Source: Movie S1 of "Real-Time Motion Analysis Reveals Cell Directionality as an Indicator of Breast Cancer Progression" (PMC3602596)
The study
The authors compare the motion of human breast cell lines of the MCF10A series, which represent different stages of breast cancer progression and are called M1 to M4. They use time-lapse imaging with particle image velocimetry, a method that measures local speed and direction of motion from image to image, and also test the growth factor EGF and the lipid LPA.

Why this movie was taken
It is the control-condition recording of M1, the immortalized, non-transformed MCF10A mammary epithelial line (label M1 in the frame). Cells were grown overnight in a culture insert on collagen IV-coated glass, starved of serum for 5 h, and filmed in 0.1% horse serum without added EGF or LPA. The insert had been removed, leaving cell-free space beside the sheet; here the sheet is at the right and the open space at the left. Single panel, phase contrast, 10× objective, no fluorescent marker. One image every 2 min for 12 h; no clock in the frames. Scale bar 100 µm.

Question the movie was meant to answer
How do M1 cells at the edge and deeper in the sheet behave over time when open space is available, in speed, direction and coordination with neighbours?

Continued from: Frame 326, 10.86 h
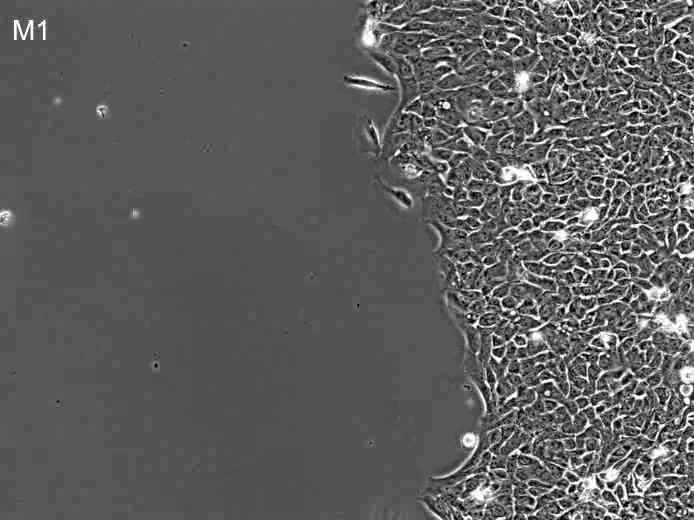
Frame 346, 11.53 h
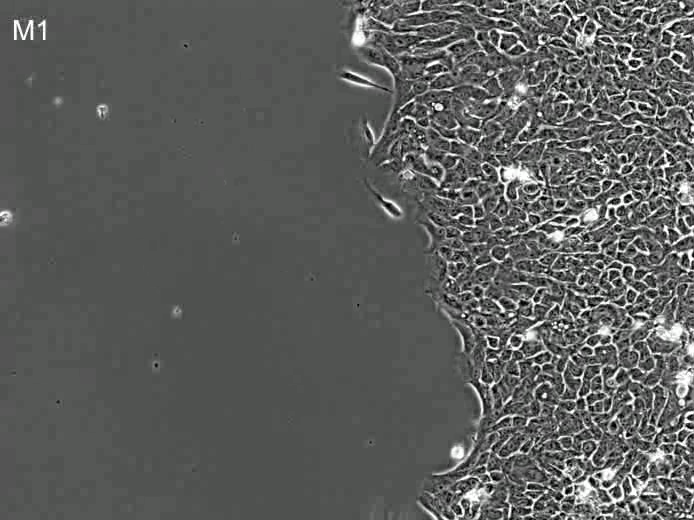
The edge cells keep advancing by up to about half a cell diameter, and the flank spindle below the wedge is beginning to migrate more independently. Its outer process lengthens from about 11.2 h and its body then follows outward, at some 30 µm/h, about twice the pace of the sheet, leaving cell-free space behind it, though a thin link could be hard to see. My earlier idea that it only kept a passive grip now looks too weak. The sheet does not form a finger behind it.

The bright arc below it moves outward while remaining curved. Farther down, one long concave margin divides into two brighter arcs around a new outward point, probably where an edge cell has gained a grip and edge tension bows the margin on either side.

The deep sheet still follows, at about 9 µm/h more than 150 µm back against 15 µm/h near the margin. The dividing cell deep in the sheet shows two bodies by about 11.0 h. Just behind the middle margin, an oval cell brightens and splits from about 11.0 h, and two adjacent bodies dim by about 11.3 h, probably another division and one within a few rows of the free edge.

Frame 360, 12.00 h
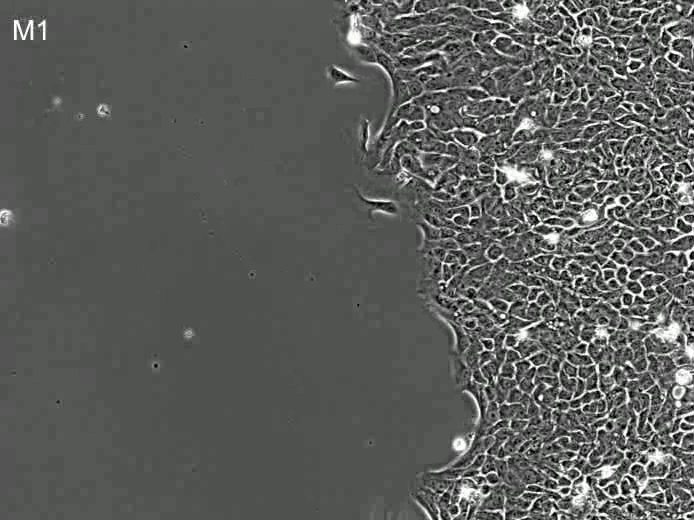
At the last interval, one loosely attached edge cell leaves the margin while the sheet keeps its modest advance. The upper spindle at the wedge, which had already lost visible contact once at about 8.5 h, draws in its inner end between about 11.70 and 11.83 h and becomes short and three-cornered. It then moves outward, leaving about 50 µm of clear space behind it. Its rear adhesion probably let go, and the sheet keeps its smooth arc with no finger following.

The flank spindle instead turns outward and branches by 11.93 h and slows to about the sheet's pace, with its inner end near the advancing margin, so my claim of independent migration was premature; competing protrusions are likelier.

The middle margin gains up to half a cell diameter, the lowest arc less. The merged bodies behind the upper edge separate and slide along the sheet and slightly inward, against the flow, supporting loose attachment. The deep sheet keeps moving outward, at 10 µm/h or somewhat more.

Over 12 h, then, free space alone has sustained slow, uneven edge advance, and the outward motion has spread through the whole visible sheet. Cells that began some 170 µm behind the edge have moved roughly 90–120 µm toward the space.

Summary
The MCF10A sheet opens by two linked processes: edge cells spread and grip the collagen IV, while outward motion spreads back through the layer, probably through junctions and the room made by cells ahead. At 0 h the cells are crowded behind a nearly straight margin. They mostly spread in the first hour, then advance by about 2.3 h. Between 1 and 3 h the outward motion reaches cells over 150 µm deep and stays there. Scallops deepen by 3–4 h, with flat cells leading at the points and smooth, probably contractile arcs lagging between them. A broad wedge forms around 5–6 h, blunts by 7 h and never becomes a finger. Alignment toward the space builds gradually from about 4–5 h, and cells near the margin become larger, so the sheet advances partly by stretching and decompressing. Spindle cells at the wedge lose visible contact from about 7.7 h, and one leaves at about 11.8 h. A few cells divide, near the edge and deep. Overall the margin gains roughly 100 µm at the lowest arc and over 200 µm at the upper end. Lamellipodia, cables and forces are inferred.

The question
The movie answers largely. Edge cells move persistently outward, at roughly 10–20 µm/h on average, slowest in the first hour and unevenly along the margin. Deeper cells follow: beyond 150 µm they show no common motion in the first hour, about 7 µm/h by 1–2.3 h, and then 9–13 µm/h, some 55–80% of the pace near the margin, with over nine in ten local patches heading toward the space. Cells starting about 170 µm back move 90–120 µm in 12 h. Direction is thus widely shared, while local deviations from it are correlated over only about 100–150 µm. In an enzymatically cleared sheet, free space alone moved mainly the leading edge (PMC3167843), so this deep response is notable. In the M4 control movie, cells move faster, about 20–30 µm/h, but far less directly toward the space. These are single movies, and EGF or LPA effects need others.

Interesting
1. Smooth arcs span several cells and reach about 100 µm at 12.00 h, both behind the detached cell and at the lower margin. They may be shared actomyosin cables that restrain advance; in MDCK sheets concave edges favour purse-string contraction (PMC12527913). Deep cells behind the lower arcs were also slowest at 7.3–8.9 h, as if the local edge sets their pace. Moderately sure. Test with live F-actin and myosin markers, laser cutting and mild myosin inhibition.

2. The upper spindle pulls free and rounds at 8.6 h, re-extends by 9.6 h as the margin catches up, and leaves at about 11.8 h without followers. Even non-transformed cells may loosen junctions, and being in front need not mean leading. The separations are clear, though a faint strand may have remained at first; the cause is unknown. Test with E-cadherin imaging and traction microscopy.

3. One bright body behind the wedge shifts no more than fixed marks on the glass in 12 h while cells around it move outward at about 9 µm/h. A deeper bright mass slides some 90 µm along the sheet while its neighbours mainly move outward. Such bodies are therefore stuck or loose objects, and judging coupling from them makes the sheet look far less coordinated than it is. Fairly sure for these two. Test by tracking labelled nuclei, with confocal depth and a death dye.

